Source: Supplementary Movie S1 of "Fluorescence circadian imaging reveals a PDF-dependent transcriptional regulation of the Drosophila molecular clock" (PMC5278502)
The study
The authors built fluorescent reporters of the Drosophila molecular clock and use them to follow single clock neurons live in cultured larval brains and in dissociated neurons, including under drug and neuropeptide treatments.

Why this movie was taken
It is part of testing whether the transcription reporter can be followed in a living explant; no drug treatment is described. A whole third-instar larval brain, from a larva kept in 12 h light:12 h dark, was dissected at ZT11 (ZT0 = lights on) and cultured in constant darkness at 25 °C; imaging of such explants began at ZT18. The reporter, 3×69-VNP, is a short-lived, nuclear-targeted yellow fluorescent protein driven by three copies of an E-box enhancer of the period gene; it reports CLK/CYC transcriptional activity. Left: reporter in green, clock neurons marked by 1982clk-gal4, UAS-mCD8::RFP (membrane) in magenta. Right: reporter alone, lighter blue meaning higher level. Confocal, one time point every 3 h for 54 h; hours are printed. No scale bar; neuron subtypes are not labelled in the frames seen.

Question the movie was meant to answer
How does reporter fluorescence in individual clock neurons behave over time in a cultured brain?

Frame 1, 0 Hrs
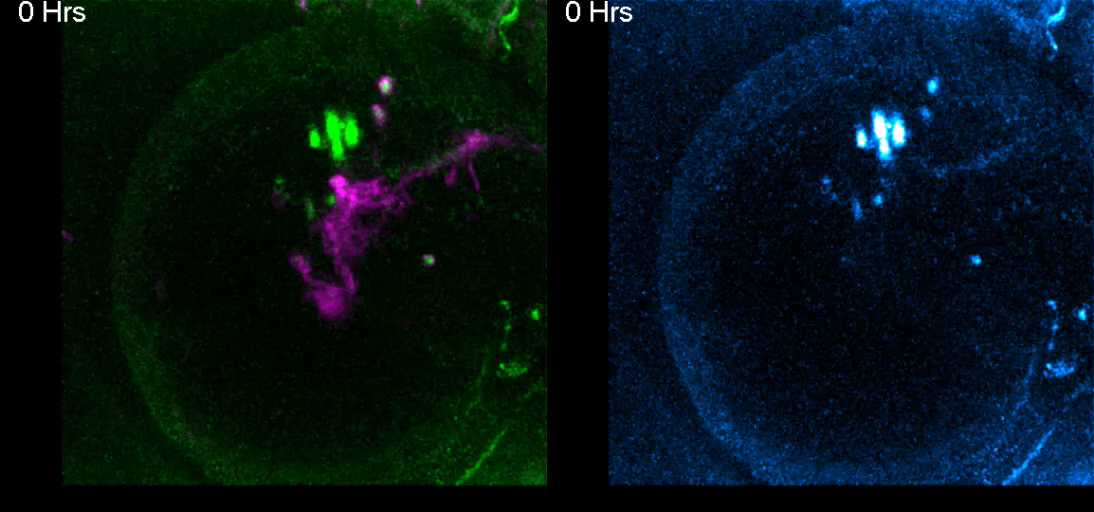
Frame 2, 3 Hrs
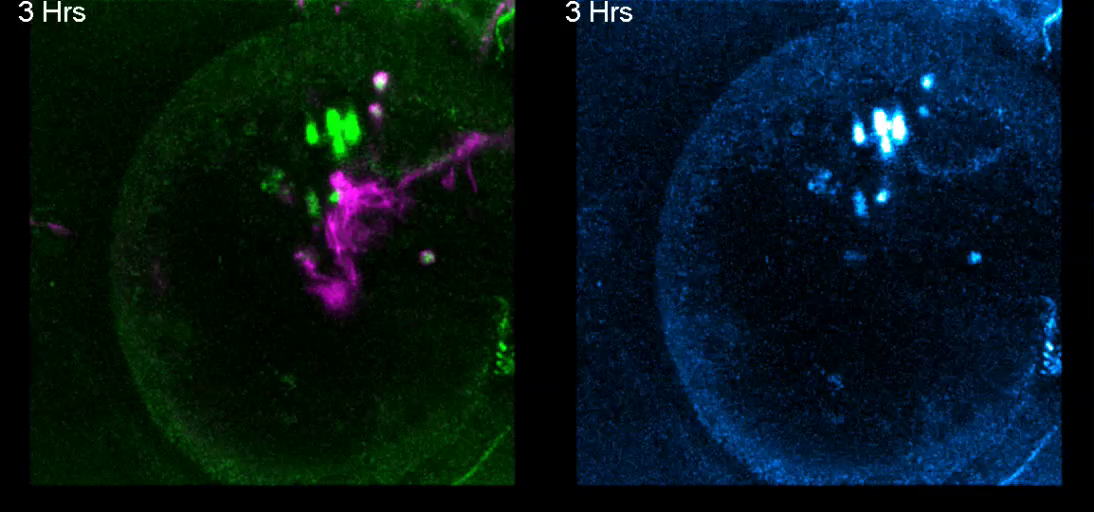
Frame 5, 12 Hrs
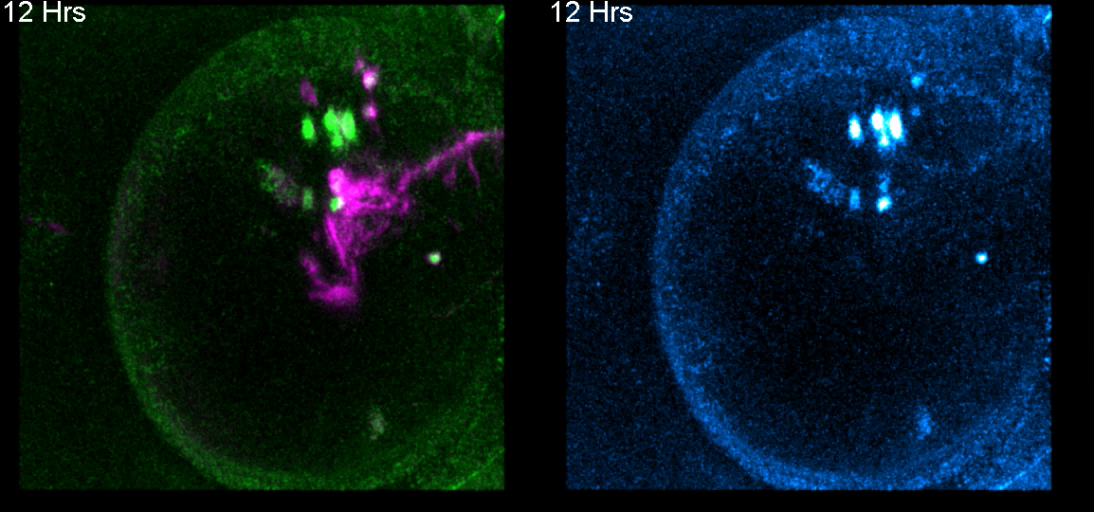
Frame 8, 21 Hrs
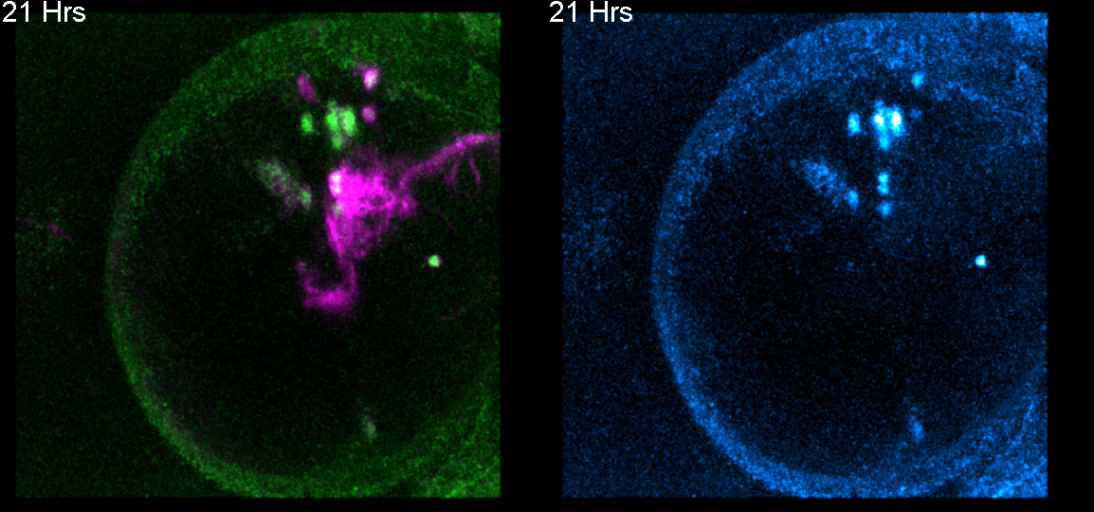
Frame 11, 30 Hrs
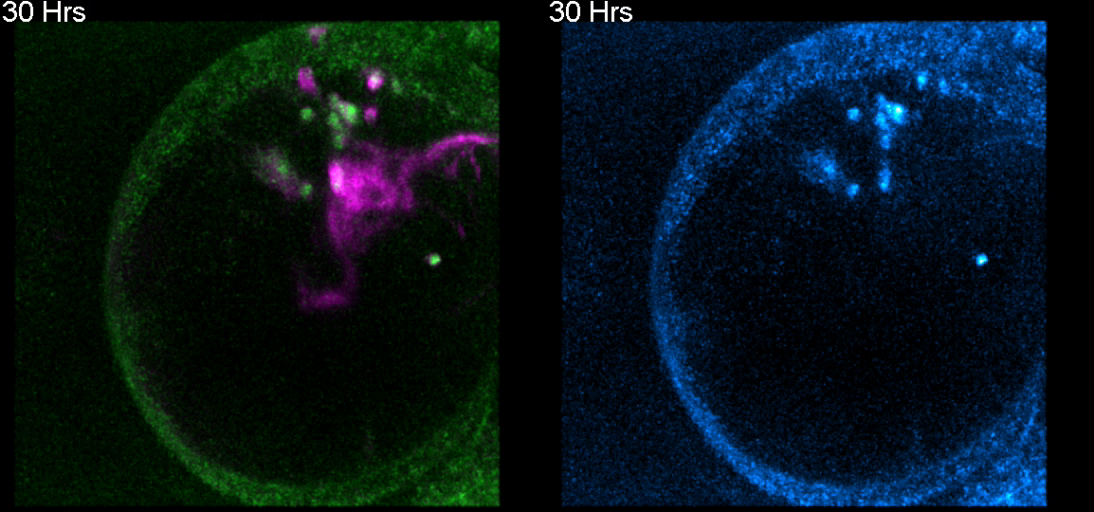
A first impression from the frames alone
Clock neurons skip the expected second transcription peak, then regain strong VNP near CT0. Seen: the group is saturated at 0-12 h, falls through 24-30 h, is haze at 39-42 h and regains saturated cores by 54 h, with no visible peak near 24 h. RFP on the same cells changes much less. Known: CLK/CYC output should peak in the evening or early night and be repressed in late night. Inferred: the cells may have stopped and restarted, be strongly phase-shifted by dissection, run with a very long period, or have escaped PER repression late. The last would resemble the steady VNP rise reported in dissociated clock neurons. Recording ends during the rise, so a second oscillation is not established.

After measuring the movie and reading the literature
Unlabelled clock-reporter cells fade, then brighten late
In one cultured fly larval brain, four bright clock-reporter cell positions faded for about 40 hours with no clear second daily peak and brightened again by 54 hours, but these cells lacked the clock-neuron marker at the start and the paper already plots similarly slow curves for marked neurons.

The first reader's time course is largely real, but its cells and its cause are not established. The tests that would decide the cause, unsaturated stacks, PER staining, per-null brains and longer recording, cannot be run on this movie.

In the single brain shown, the reporter in the bright dorsal cluster is highest at about 3 h, falls to a minimum at 42 h and climbs again, mostly between 48 and 54 h. Three of four core positions show no peak near 24 h. The fourth, the right core, is clipped until about 27 h: a tight measurement gave a bump at 27 h, a wider one a decline with a shrinking clipped area. All four positions are brighter at 54 h than at 42-48 h, but only the satellite can be followed with confidence; forward and backward tracks of the others disagree.

These are not shown to be marked clock neurons. None of the four positions carries red marker at 0 h, while three of three neighbouring marked cells do. In the paper's stills, canonical dorsal clock neurons carry clear marker. Larval brains do hold further CLK-positive dorsal cells, a possible identity that remains inference.

The late rise is wider than the group. Eight nuclei, chosen because they were bright at 54 h, all rise at least twofold, including three that had been dark. None of three cells marked at 0 h rises beyond two standard deviations, though the isolated one gains 1.2-fold, and surface tissue does not rise. A plain gain change is therefore unlikely; a depth or projection effect is not excluded.

Missing a 24 h peak is ordinary here. The authors report a mean explant period near 29 h, allow up to 36 h and find many neurons arrhythmic. One of the three DN1 example traces in Figure 2a peaks at 6 h, reaches its trough near 34 h and recovers by 48 h. The present interval, from about 3 h to at least 54 h, is longer than their limit.

I put slow, unstable cycling in culture at about 45%. Late reporter onset in additional or developing cells is next, about 30%, because dark nuclei turn on and identity is lost in the trough; the companion movie shows glia gaining a PER reporter. Escape from PER repression is weaker: dissociated neurons drift upward rather than fall and then climb. The nearest paper is the source itself. What remains new is narrow: unlabelled cells, a longer interval and a wider late rise, in one brain.

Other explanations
1. Late reporter onset in additional or developing cells, on top of decay of the first group: about 30%. For: the upper-left RFP+ cell and two spots were near zero for most of the movie and bright at 54 h (3 of 8); the lower-right core lies beside the earlier haze; late cores are round, early ones elongated; cluster identity is lost; S2 shows glia turning on a PER reporter. Against: the satellite and lower-left cells can be followed at much the same place before and after; S2's glial change is far broader. No developmental marker tested.

2. Escape from PER repression or PDF drive, as in dissociated neurons: about 8%. For: vehicle-treated dissociated cells drift up, mean about 2-fold in 24 h. Against: here a long fall precedes a rise within 6-9 h. No PER measured.

3. Loss of health, bleaching or stress for the fall, with non-clock change at the end: about 12%. For: the red arbor dims and blurs, and one RFP+ upper-right cell fades from 47-66 to about 12. Against: the isolated RFP+ cell keeps its green.

4. Dissection phase reset with a near-24 h period: under 5%; phase shift alone does not remove a peak from 54 h. A clipped peak in the right core remains possible.

5. Display gain, focus or splice artefact: about 5%. Gain is disfavoured by surface tissue and the upper-right pair; no duplicated frames. Depth change, deconvolution or projection cannot be excluded without stacks.

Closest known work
Nearest: PMC5278502 (source, opened). Same reporter, preparation and sampling; slow curves with one late rise are in Figure 2a. What is left as new: RFP-negative cells, an interval over 36 h, and a late rise that includes formerly dark nuclei, all in one brain.

PMC5643464 (opened, passages): same laboratory and reporter; dissociated neurons rise steadily without oscillation, ascribed to impaired PER feedback and PDF. Differs: dissociated, no long prior fall.

PMC7382950 (opened, passages): PER-LUC in cultured adult brains; of two l-LNvs, one tested rhythmic near 24 h, the other did not. Differs: adult, PER reporter.

PMC2628352 (opened, passages): L3 brains have more CLK+ cells than the canonical groups (DN1*, possibly DN3s, LNds, l-LNvs). A candidate identity only; fixed tissue.

PMC8211545 (not opened; search summary): single-cell PER and TIM imaging in cultured adult brains.

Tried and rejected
Hidden 24 h peak: not present in the cluster total or in 3 of 4 positions; unresolved in the clipped right core. Global gain change: disfavoured by tissue and upper-right pair; the isolated cell rises 1.2-fold. My first draft swapped the 48-54 h numbers of the upper-right pair and the isolated cell and called the latter flat; corrected. RFP as same-cell control: rejected. Duplicated frames: none. Tight-disc tracking of cluster cores: unreliable through the haze, as forward and backward tracks disagree. Whole-field rise map: the 42-48 h control map gave peaks up to 95, so weak peaks in the 48-54 h map were not counted. S2 as a repeat: different reporter and glial contamination. Literature searches for a dissection phase reset or a pupariation effect: no direct match.

